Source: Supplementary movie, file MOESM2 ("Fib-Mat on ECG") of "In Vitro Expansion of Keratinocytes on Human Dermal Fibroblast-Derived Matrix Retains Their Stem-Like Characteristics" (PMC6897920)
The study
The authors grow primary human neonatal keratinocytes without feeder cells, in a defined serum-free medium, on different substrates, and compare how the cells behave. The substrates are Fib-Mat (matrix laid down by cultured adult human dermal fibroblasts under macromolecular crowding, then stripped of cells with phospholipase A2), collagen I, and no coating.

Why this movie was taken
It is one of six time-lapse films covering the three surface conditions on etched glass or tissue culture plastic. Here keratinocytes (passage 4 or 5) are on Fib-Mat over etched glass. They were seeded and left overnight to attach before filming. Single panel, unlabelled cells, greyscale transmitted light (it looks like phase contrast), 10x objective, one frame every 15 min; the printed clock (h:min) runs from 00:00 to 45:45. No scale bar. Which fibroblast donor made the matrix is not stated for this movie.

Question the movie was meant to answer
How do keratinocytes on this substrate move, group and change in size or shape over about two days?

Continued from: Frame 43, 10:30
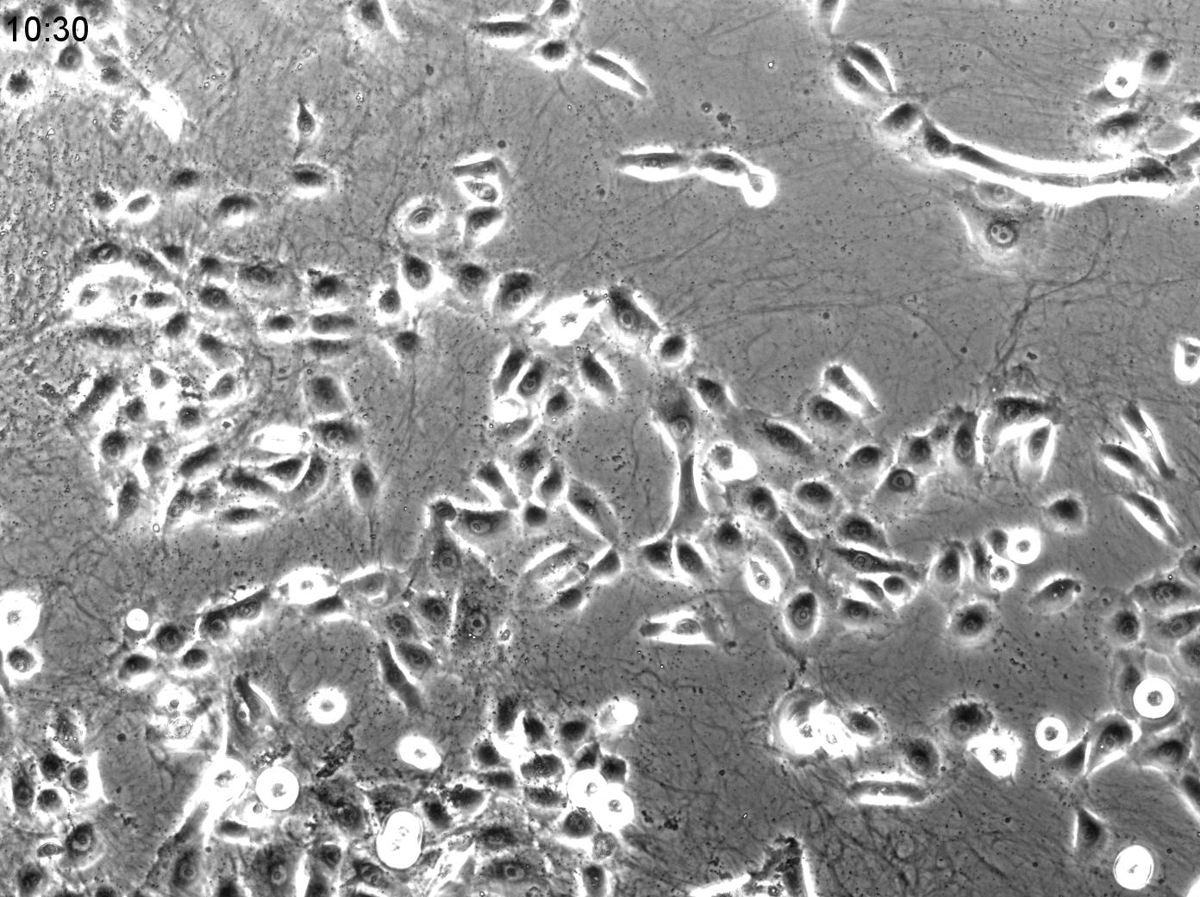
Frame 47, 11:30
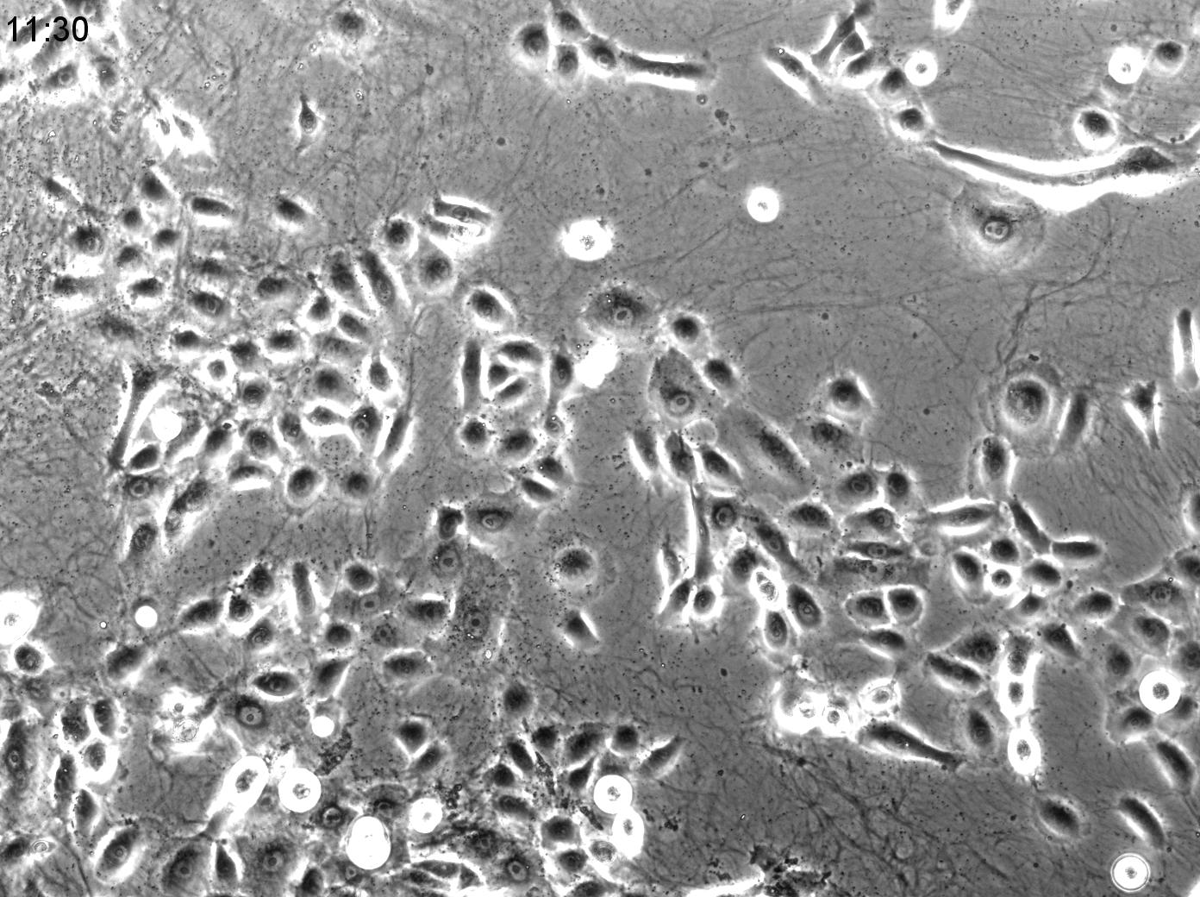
Small keratinocytes are trading partners again: the loop between the central and right-hand groups opens below by 11:30, leaving mainly one contracted cell between their upper ends. The links noted at 10:30 were therefore temporary, while the central cells gather closer to the left-hand patch and a lone cell beneath the right-hand group joins it by 10:45.

Higher up, three cells come apart. Two spread cells leave in opposite directions, one joining the top group by 11:15 and the other approaching the upper-right chain. Their round companion stays almost still once they depart, supporting the idea that round cells are often carried by neighbours and grip matrix too weakly to crawl.

In the right-hand group, the round, two-lobed cell gives way to two flattened cells side by side by 10:45, strengthening the division reading. The large flat cell beside the opened gap shortens and reflattens, so its stretching was reversible, probably as tension eased.

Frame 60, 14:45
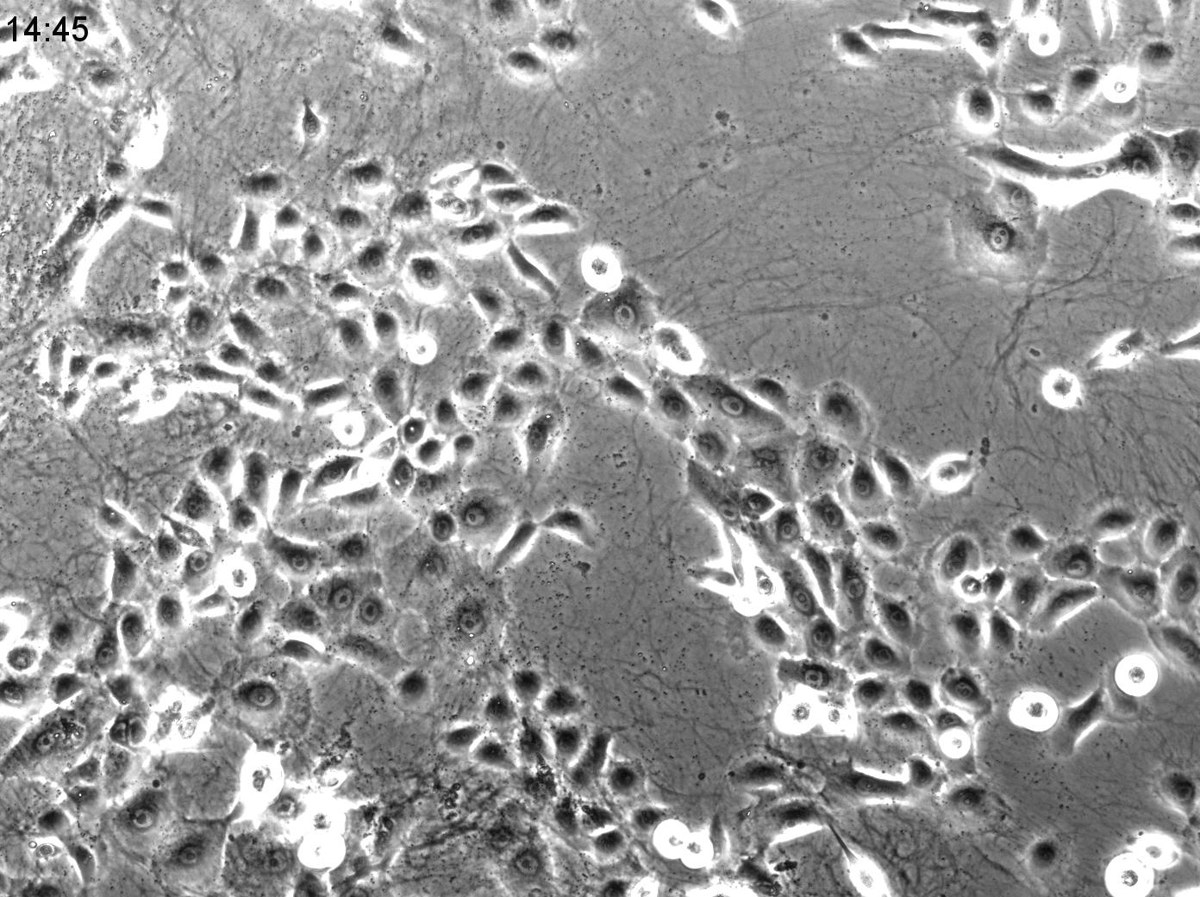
The small keratinocytes are gathering into a broader cohesive network, with contacts now outlasting many earlier ones. The central cells merge with the left-hand patch, and a file reconnects them to the right-hand group by 12:00 and is still there at 14:45. That group also packs closer and gains a file to the far-right cells by 14:15. Cadherin contacts are probably spreading as crowding makes encounters frequent, though cells keep shifting within the sheet. Along its edge facing open matrix, stretched cells thin until 14:15, then give way to a contracted, many-armed form, suggesting built-up tension and release.

The round cell I followed at 11:30 stays put until an elongated cell arrives beside it at 13:00; both then seem to travel as one body to the network, strengthening the carried-cell idea.

The upper-right flat cell barely moves, but the broad cell right of the main group elongates by 12:30 and appears to migrate away, so size alone does not prevent motility.

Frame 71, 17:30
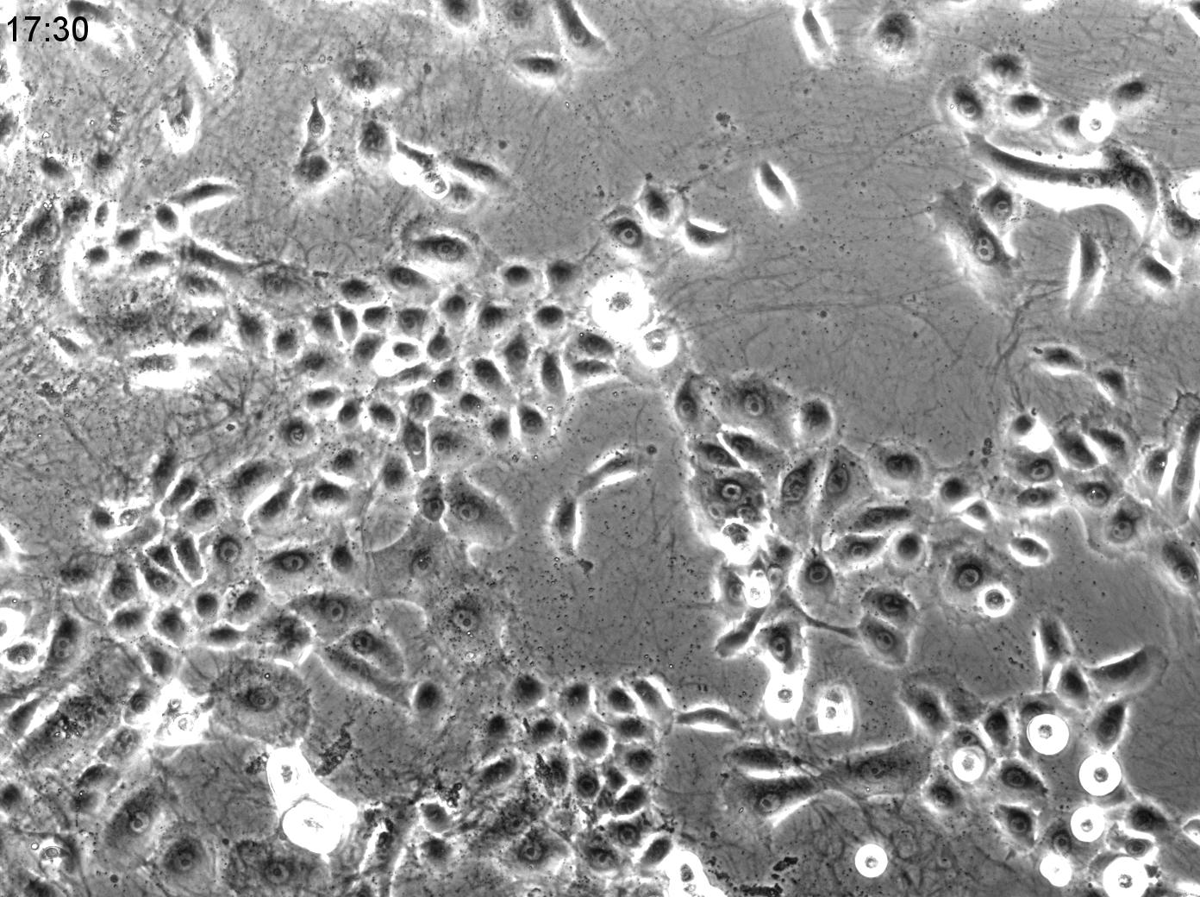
At least one keratinocyte divides here, the clearest case so far because it has no neighbour that could be mistaken for a daughter. The isolated round cell above the far-right cells is two-lobed by 15:15 and two cells by 15:45, which spread and later join the cells below. Some round cells are therefore mitotic, while the two persistently round ones lower down still look carried by spread neighbours.

The central network and the lowest cluster pack into cobblestone-like patches, probably as cadherin contacts extend around each cell, yet cells at the upper edge scatter. Cohesion remains local: the file to the far-right cells opens by 15:45 and is nearly closed again by 17:30, while the bridge to the right-hand group shrinks to two round, bright bodies. I overstated the durability of these links at 14:45.

One of those bodies enlarges by 15:45 where a large flat cell had been, and stays bright. That cell has probably contracted, perhaps dying or stacked under another; mitosis looks less likely.

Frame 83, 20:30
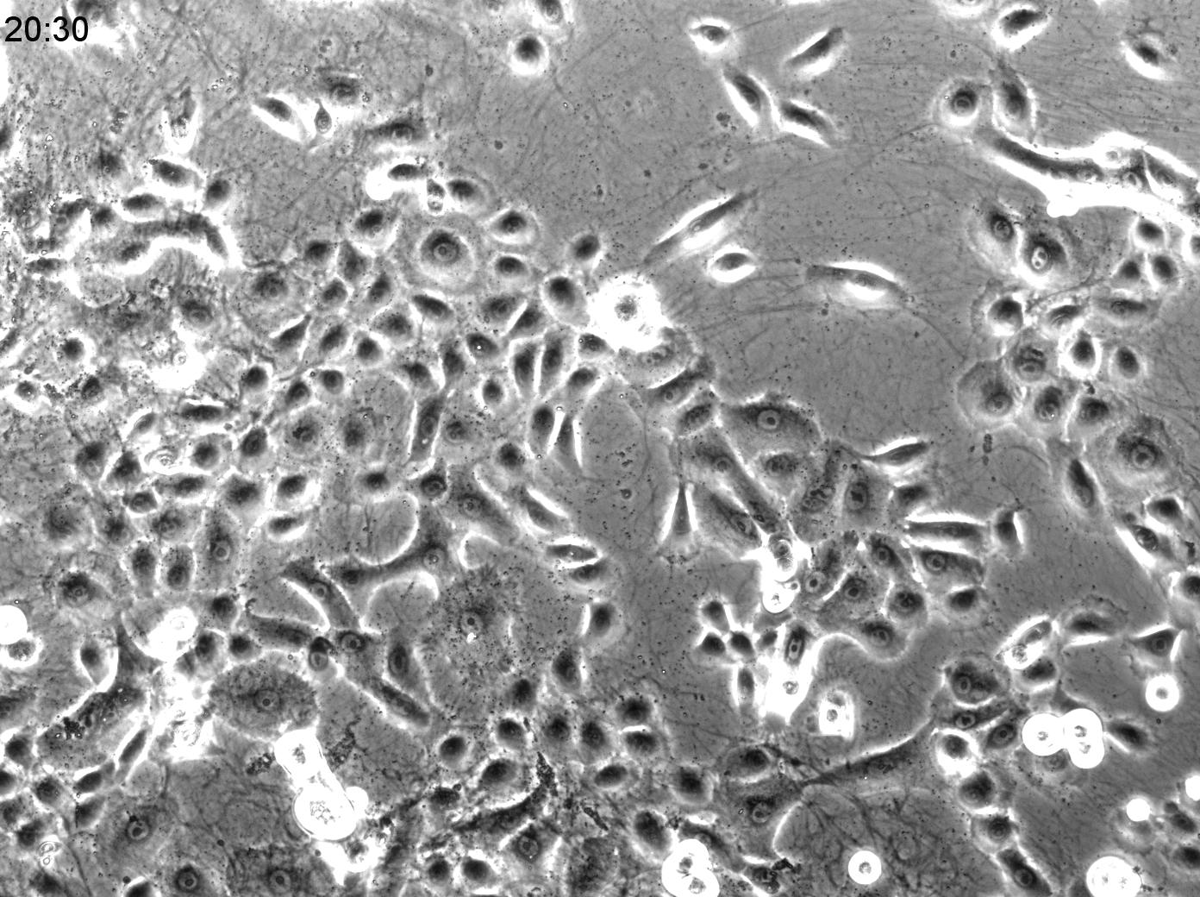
Small keratinocytes are now filling the gaps between their groups, though individual links still turn over within an hour or so. By 20:00 the central patch sends cells down around a nearly immobile large flat cell toward the lowest cluster, whose tight packing at 18:00 has loosened; its cobblestone order was transient.

The file to the far-right cells closes by 18:30 but opens again by 19:00. One cell then crosses the gap, trailing a thin process at 19:30, and has joined the right-hand group by 20:30, probably as traction at its front overcame its rear adhesions.

A round cell beside this gap tests the carried-cell idea. Left alone, it stays put from 18:30 to 19:30; a spread cell reaches it by 20:00, yet by 20:30 the round cell has shifted only about a cell's width and the two are still together. Contact alone therefore need not carry a round cell far, and more than two hours spent round without dividing argues against mitosis.

On the bridge, one bright body dims and flattens in place by about 18:45, so its rounding was probably reversible, and spread cells occupy that spot by 20:30. The other stays bright with a ragged outline, making mitosis still less likely and favouring death or stacking.

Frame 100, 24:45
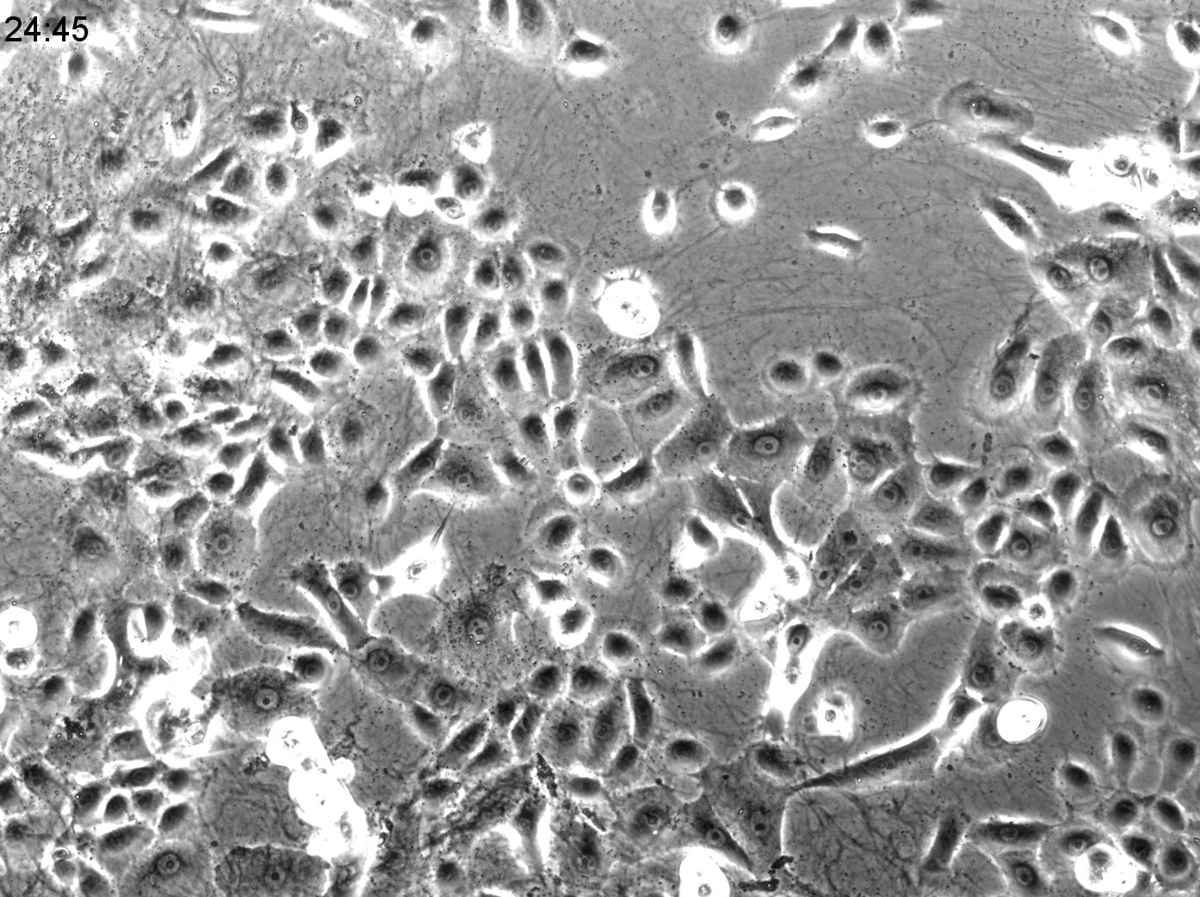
The small keratinocytes are joining the right-hand group to the far-right cells through a broad sheet, using both migration and division. A file extends toward the gap by 22:00, thickens to several cells by 23:15 and reaches the large far-right flat cell by 24:00; it is still continuous at 24:45. Within it, a cell that is round and bright from 22:15 to 22:45 gives way to two lying side by side at 23:00. More neighbours per cell probably means more cadherin contacts to share traction, making this link sturdier than the earlier single files.

Division also continues outside the sheet. At the edge of the upper far-right cells, a cell standing apart is round at 21:30 and two cells by 22:00, a clear case. Above the group, a bright, rounded cell at 22:00 looks lobed by 22:30, and two small cells lie there by 23:15, another likely one. The round cell I followed at 20:30 is probably the small bright one now enclosed by the sheet: it stays round to 24:45 and drifts slowly with its neighbours, too long for ordinary mitosis, so it is probably dying or stacked.

A bright pair near the lower-right cluster merges into one rounded mass by 23:15, suggesting loosely attached cells clumping or one engulfing another. In the central network, the many-armed bridging cell contracts to a bright, angular body by 24:45, as if its attachments yielded to tension.

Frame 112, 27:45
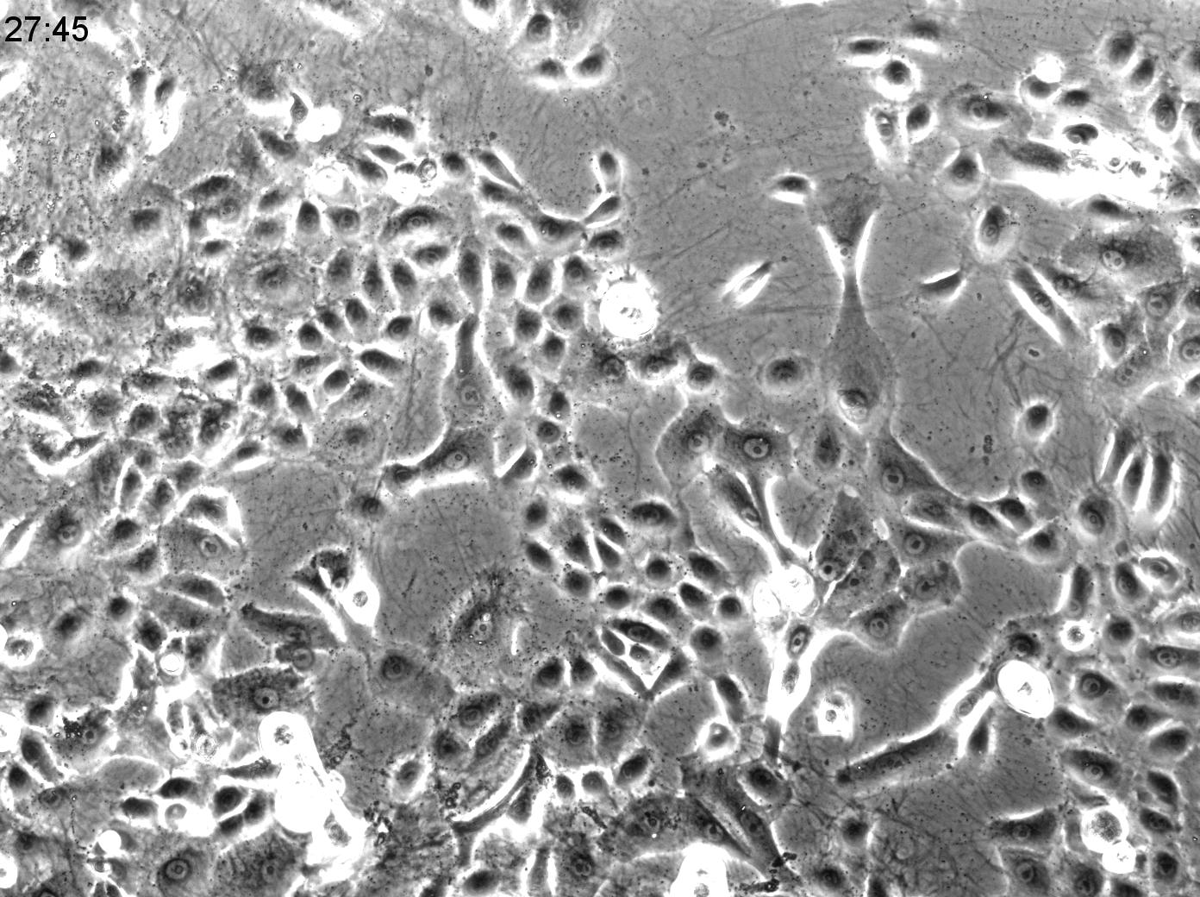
The keratinocytes keep dividing and tightening local groups, but they cannot hold the broad links. I called the sheet between the right-hand group and the far-right cells sturdy at 24:45; by 27:45 only a narrow file remains above widened bare matrix, so traction apparently still outcompetes cadherin contacts when cells move apart.

From this group a large, flat cell, or two end to end, stretches into open matrix by 27:15, with a spreading fan ahead of a thin waist. That shape suggests lamellipodial advance against a held rear, again showing that large cells can move.

At the central patch's edge, a round cell at 26:15 is two-lobed by 26:45 and two elongated cells by 27:45, a likely division. Small cells pack below it while two flat cells, hardly displaced, become stretched beside opening matrix.

The many-armed bridging cell rounds by 25:15 but is partly respread by 27:45, so its contraction was probably reversible rather than death.

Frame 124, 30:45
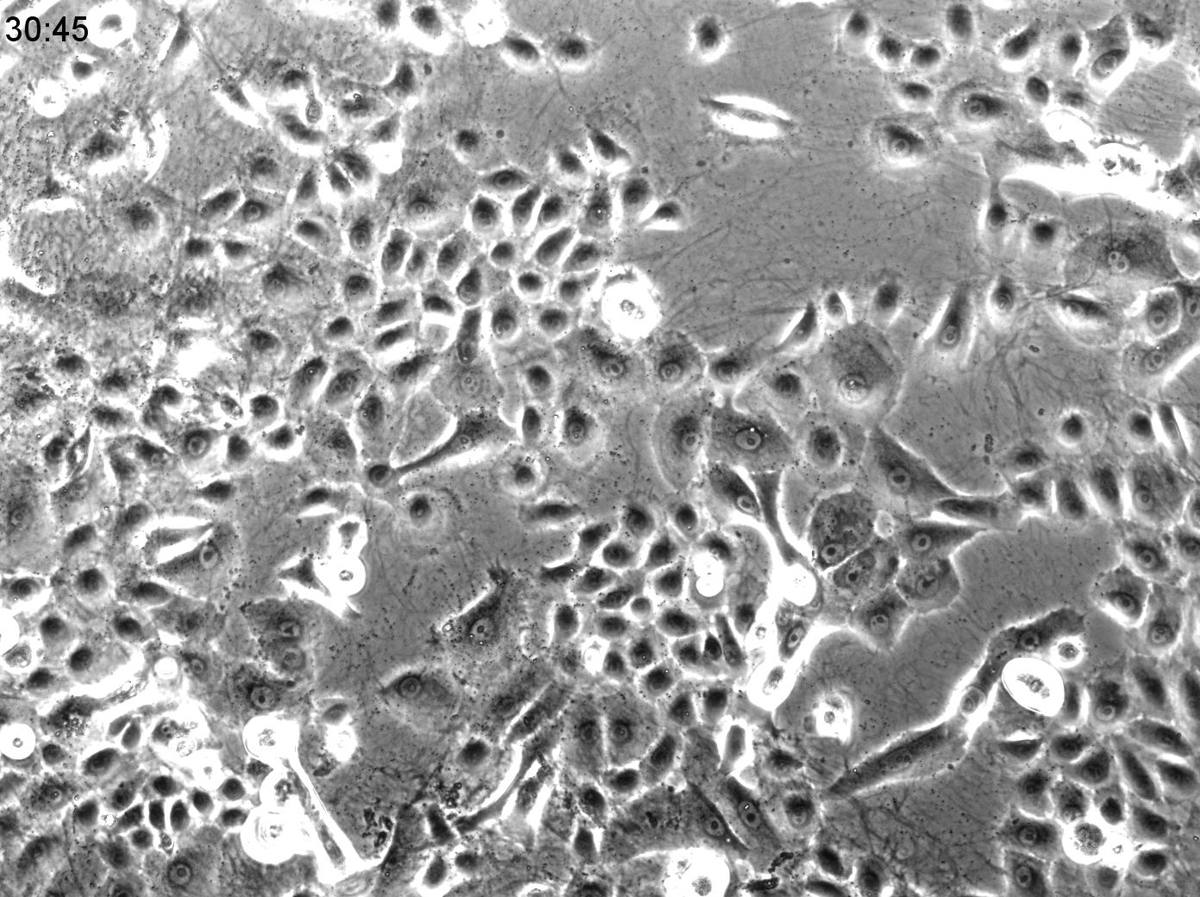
Small keratinocytes are exchanging members across open matrix while packing tightly behind it, so single-cell migration and cohesion run side by side. One appears to leave the central patch after 28:15, crosses bare matrix alone and reaches the right-hand group by about 30:15, where small cells now line the upper edge. Below, two clusters tighten into cobblestones, probably through spreading cadherin contacts, while the narrow file to the far-right cells survives.

The stretched pair at 27:45 parts by 28:15: its upper end leaves, and the large flat lower cell rounds out around a nearly unmoved nucleus. I read this as a large cell advancing; more likely a mobile partner was pulling on a well-anchored one.

The many-armed cell loses its lower tail between 30:15 and 30:45 and contracts again, suggesting repeated tension and release. Below it, a spread cell becomes a bright ring by 30:15, then looks ragged and lobed; division and blebbing death are both possible.

